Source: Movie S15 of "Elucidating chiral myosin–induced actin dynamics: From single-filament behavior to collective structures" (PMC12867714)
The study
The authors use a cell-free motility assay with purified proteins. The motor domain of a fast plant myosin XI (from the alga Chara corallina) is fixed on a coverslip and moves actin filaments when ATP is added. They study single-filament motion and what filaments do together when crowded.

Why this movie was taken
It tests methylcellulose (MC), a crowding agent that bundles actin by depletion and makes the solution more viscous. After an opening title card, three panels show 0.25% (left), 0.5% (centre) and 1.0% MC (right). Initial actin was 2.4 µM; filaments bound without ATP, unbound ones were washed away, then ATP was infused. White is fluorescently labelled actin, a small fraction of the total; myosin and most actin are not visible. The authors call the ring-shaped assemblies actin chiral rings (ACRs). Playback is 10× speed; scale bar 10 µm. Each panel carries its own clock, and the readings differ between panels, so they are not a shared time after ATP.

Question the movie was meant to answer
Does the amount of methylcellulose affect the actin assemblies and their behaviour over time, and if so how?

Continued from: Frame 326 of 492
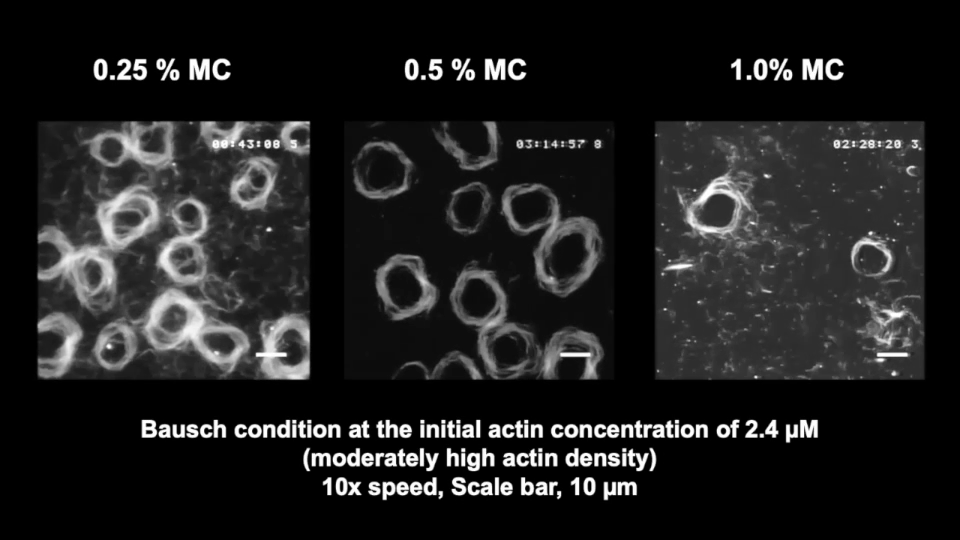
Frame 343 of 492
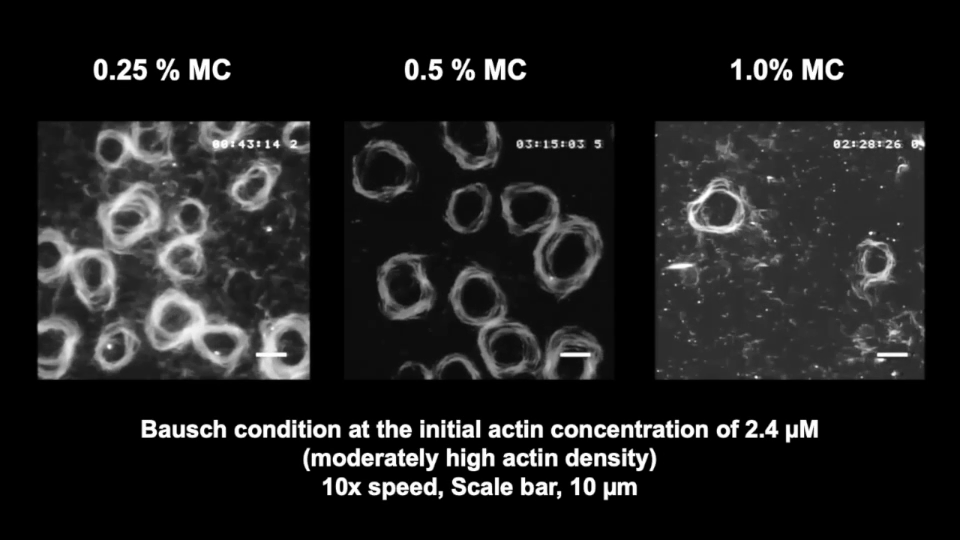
Repair now outpaces breakdown in the surviving rings as myosin keeps redistributing filaments. Over 5.7 s at 0.25% methylcellulose, the remnant's faint loop disperses within about 2 s, confirming that it was not a new ring. The central ring splays strands from one side and its wall partly opens, then these draw back into an angular closed outline. Filaments still circulating in the intact wall probably recapture the strays. The ring with a divided lumen also survives, so crossing strands do not reliably predict collapse.

At 0.5%, all the main rings persist with only local fraying and one continuing dent.

At 1.0%, strands stream from the unravelled cluster to the smaller ring, which loosens, gains a frayed tail on that side and brightens by about a quarter. It is probably recruiting these filaments, though some of the gain may be strands merely lying against it. The curled bundle near the field edge keeps turning and changing its bend. The larger ring sheds its outer strands but keeps a cleaner, polygonal wall, so losing loose actin need not destabilise a ring.

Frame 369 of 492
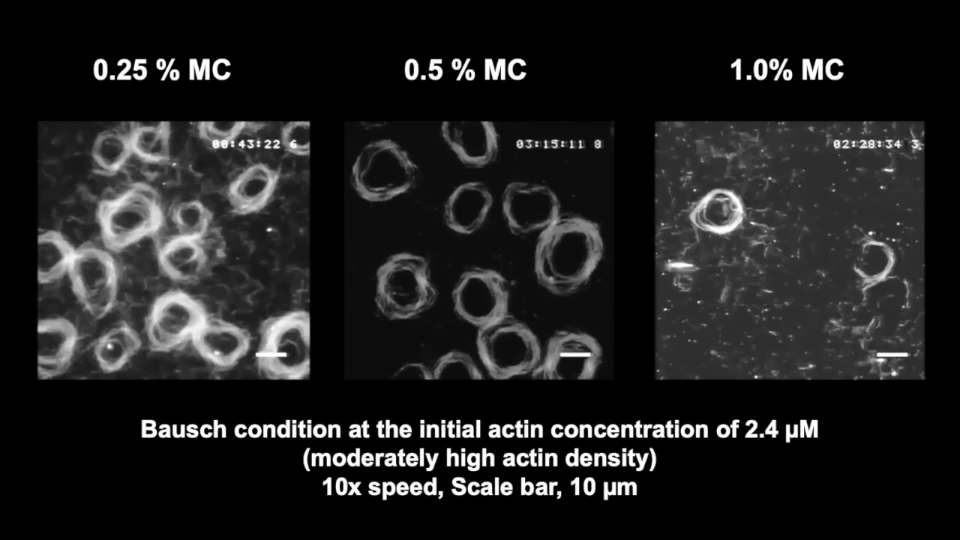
Myosin drives the two rings at 1.0% methylcellulose to opposite fates over 8.3 s, while both keep circulating clockwise. The larger loses its polygonal corners and tightens into a round, bright, compact wall, probably as strays rejoin a shared curve. The smaller opens within about 3-4 s into a C-shape, while a long curved strand extends from its edge toward the dispersing tangle. Its fluorescence, raised by the incoming strands, falls again, so the recruitment was not lasting, although this ring has re-closed once before. High methylcellulose therefore doesn't guarantee that a ring stays closed, and strands arriving from the tangle may even have disturbed it. Near the field edge a second bright clump splays into strands within a few seconds, so actin keeps arriving here in clumps that myosin takes apart.

At 0.25%, the central ring opens on one side and sprays a tuft of fine filaments, then draws partly closed with the tuft still attached. The small ring beside it thins and shrinks, while another ring clears the strand dividing its lumen, so losses and repair still coexist.

At 0.5%, all the main rings persist, one gaining only a dented, heart-like outline. This remains the steadiest population so far.

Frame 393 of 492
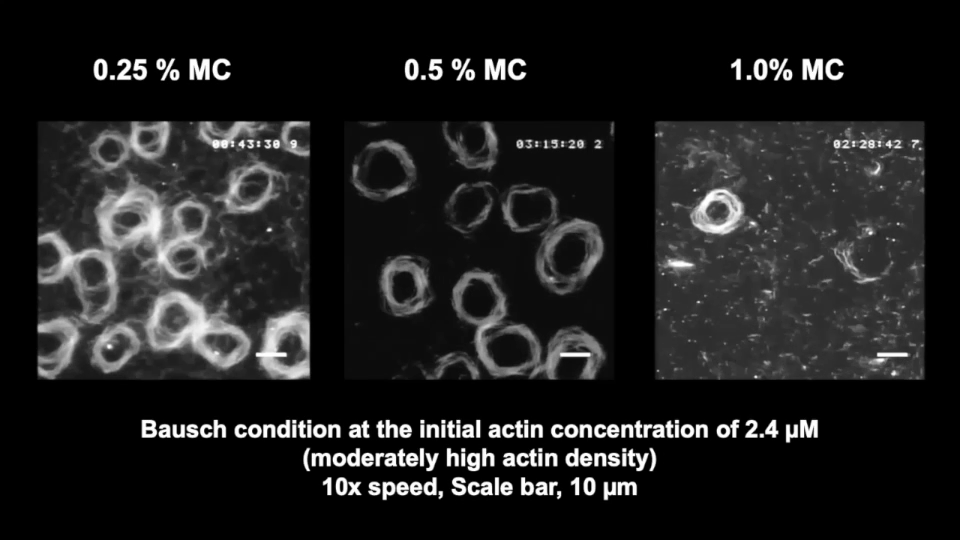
Myosin is now dismantling the smaller ring at 1.0% methylcellulose while still carrying it around its old path. Over 8.4 s its C-shaped arc swings clockwise through about a third of a turn, splays into a V of strands, and ends as a faint, frayed curve with roughly half its fluorescence gone, while the long strand beside it disperses. With few bundles nearby, filaments leaving the arc are probably not replaced, though some curvature remains, so re-closure isn't ruled out. The larger ring stays compact after briefly throwing out a tail. Cohesion can therefore hold a well-filled ring at this concentration without rescuing a depleted one.

At 0.25%, the small ring that had shrunk becomes rounder with a wider lumen, so its thinning was reversible. Its neighbour closes as most of its tuft disperses, but soon frays again. Meanwhile an isolated oval ring sheds tails, and strands again divide the elongated ring at the left cluster's edge.

At 0.5%, the main rings all persist. One draws its loose strands into a thick, compact wall; the thin ring remains gapped yet recognisable.

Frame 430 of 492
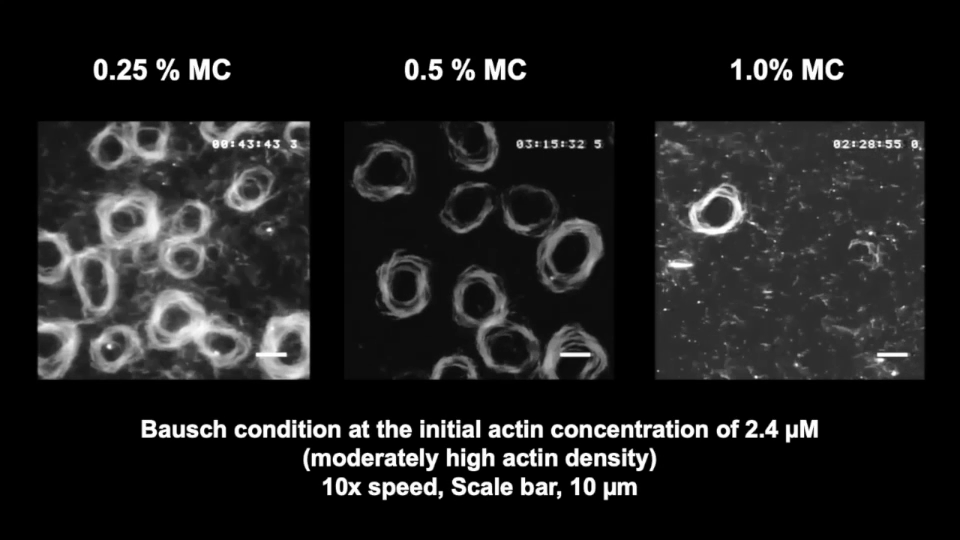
Myosin has now all but erased the smaller ring at 1.0% methylcellulose, yet what is left still follows the ring's path. Over 12.3 s its frayed arc travels clockwise through roughly another half turn, thinning into a few strands and reforming faint curves on a smaller circle as it goes. Turning therefore outlasts closure: a few filaments can follow the curve but no longer fill it. Scattered filaments nearby keep shifting, so mobile actin is present but is not being gathered into the wall. The larger ring clears its inner strands and opens a wider lumen while staying bright and closed, so ring loss here is individual, not a general failure of motility.

At 0.25%, a faint loop forms where the large ring meets the central ring, then fades within about 8 s, probably because too few filaments entered it. The central ring sheds its tuft and rounds up. The oval ring throws out a long tail, loosens into overlapping loops, then tightens again, and the elongated ring clears its dividing strand.

At 0.5%, all the main rings persist, but one wall thins markedly on one side and the recently compacted ring frays, so stability here still involves filament exchange or rearrangement.

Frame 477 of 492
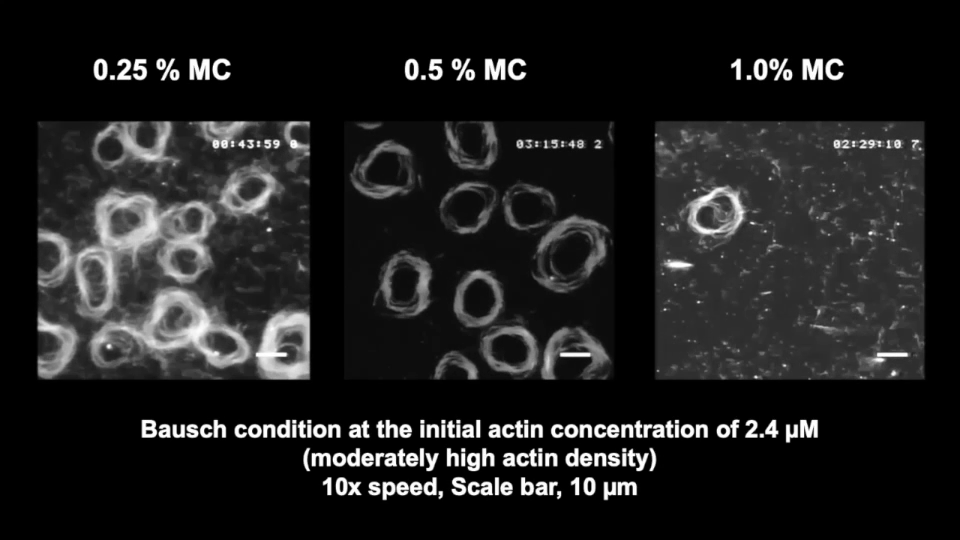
Myosin has finished dismantling the smaller ring at 1.0% methylcellulose: its last strands swing on clockwise as a faint arc and disperse within about 5 s of this 15.7 s interval, and no ring replaces it although the scattered filaments keep moving. A diffuse streak of actin elsewhere holds its place and direction throughout, perhaps a bundle lying just above the glass. The larger ring stays closed but throws out a tail, then dims and loosens as strands curl into its lumen, so its compactness was temporary too.

At 0.25%, all the main rings persist. Strands bridge the large ring and its small neighbour, which gains an extra faint loop, probably through filament exchange. The ring with a bright spot inside fades and frays toward the next ring, probably a net loss of filaments.

At 0.5%, two touching rings draw apart into smooth, compact ovals, while the largest loosens into separate layers; none is lost.

In these fields, ring persistence therefore doesn't simply rise with methylcellulose. Circulation continues at similar pattern speeds in all three, so failing motors don't explain the differences, but few rings, unmatched clocks and different amounts of visible actin limit any further conclusion.

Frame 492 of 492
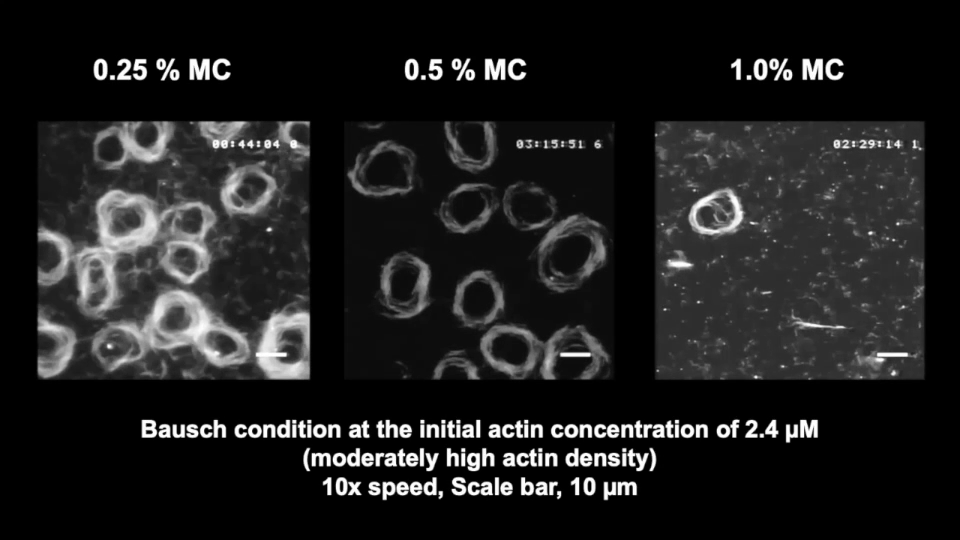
Myosin keeps reshaping the rings to the end without dissolving another. At 1.0% methylcellulose, over 3.4 s, the loosened ring draws its outer strands into a sharper wall, though strands still curl through its lumen, so its loosening was reversible. Elsewhere, the diffuse streak that had held its place sharpens within some 2 s into a bright, nearly straight bundle about 18-20 µm long, then splays at one end. Because its position and direction hardly change, a ready-made bundle has probably settled onto the glass, where motors begin to pull it apart; filaments zipping together there is less likely. It does not curve like a ring, although a much shorter bundle earlier curled tightly, so length or thickness may decide whether a bundle can bend.

At 0.25%, over 5 s, strands again divide the elongated ring, the isolated oval ring curls a strand into its lumen and then partly reabsorbs it, and the central ring turns angular. At 0.5%, all rings persist with minor wall rearrangements.

The 0.5% and 1.0% clocks stop before the movie ends, so their final stillness isn't motor arrest. Overall, 0.5% holds the steadiest rings here, but these single fields cannot establish an optimum.

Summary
Surface-fixed Chara myosin XI uses ATP to drive actin filaments, which travel together around closed, curved paths. Rings already exist when actin first appears, so the movie shows maintenance over about 100 s, not assembly. Actin circulates clockwise at all three methylcellulose concentrations, in every ring measured. The wall patterns move at about 3.0, 3.7 and 3.0 µm/s at 0.25%, 0.5% and 1.0%. Each image blends about a second, and the cloned motor moves actin at about 20 µm/s [PMC8872768], so these are probably lower limits for single filaments.

At 0.25%, crowded rings split, fray, link and repair. An elongated one pinches into a figure-of-eight by 42:44, opens by about 42:54 and is gone by 43:14; meanwhile a faint loop beside a large ring fills into a bright ring. At 0.5%, the main rings persist from about 03:14:10 to 03:15:52 while changing shape and wall thickness. At 1.0%, bundles and clumps repeatedly appear on the surface, and several are pulled apart. One of two rings opens near 02:28:15, recloses, gains strands from a nearby clump, opens again by about 02:28:30, and its remnant circles on as an arc before dispersing by about 02:29:00. The other repeatedly loosens and tightens.

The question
Partly. The three assemblies differ: crowded, exchanging rings with a surrounding mesh at 0.25%; well-separated, steadier rings at 0.5%; few rings among scattered filaments, bundles and clumps at 1.0% (frames 253, 343, 492). Rotation does not: direction is shared and pattern speed shows no progressive slowing. Ring loss occurs at 0.25% (253-343) and 1.0% (343-450), but no main ring is lost at 0.5%, although a partial ring at the lower edge leaves view or disappears by about 381. Persistence therefore doesn't simply rise with methylcellulose. The authors' companion movie without the polymer (Movie S2) also shows clockwise rings, nearly all lasting about a minute, so 0.5% is not shown to be better than none. One field each, two rings at 1.0%, unmatched clocks and unequal visible actin prevent attributing these differences to methylcellulose alone, and ring formation was not filmed.

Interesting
First, actin may redistribute between rings at 0.5%. From frame 181 to 492 the sparse ring's fluorescence more than doubles, with fluctuations, while its neighbour separates from a larger ring and loses about two-thirds, although the whole panel dims only by about a fifth. The sparse ring's gain cannot be bleaching; direct transfer is uncertain, since few free filaments are visible. Photobleaching or photoactivating one ring would test it.

Second, an open ring may reclose or fail, and the amount of actin alone may not decide. The smaller 1.0% ring closed a gap near frame 326 as the gap moved round with the rotation. It failed after 352 with no less fluorescence than when it had reclosed, just after taking in strands from the clump. Strands of the wrong polarity may have disrupted it, with low confidence from one ring. Laser-cutting rings of measured actin content, with and without polarity-labelled filaments added, would test it.

Third, clumps and bundles at 1.0% seem to arrive ready-made: a cluster (282-304) and the late 18-20 µm bundle (430-487) sharpen in place from a diffuse haze. Methylcellulose bundles actin in solution above about 0.2% [PMC2443286], so at 1.0% it may store actin outside rings. A short bundle nevertheless curls into a C about 4 µm across (312-364), so bundling does not by itself prevent bending. Imaging above the surface, and adding preformed bundles of known length, could separate storage from stiffness.

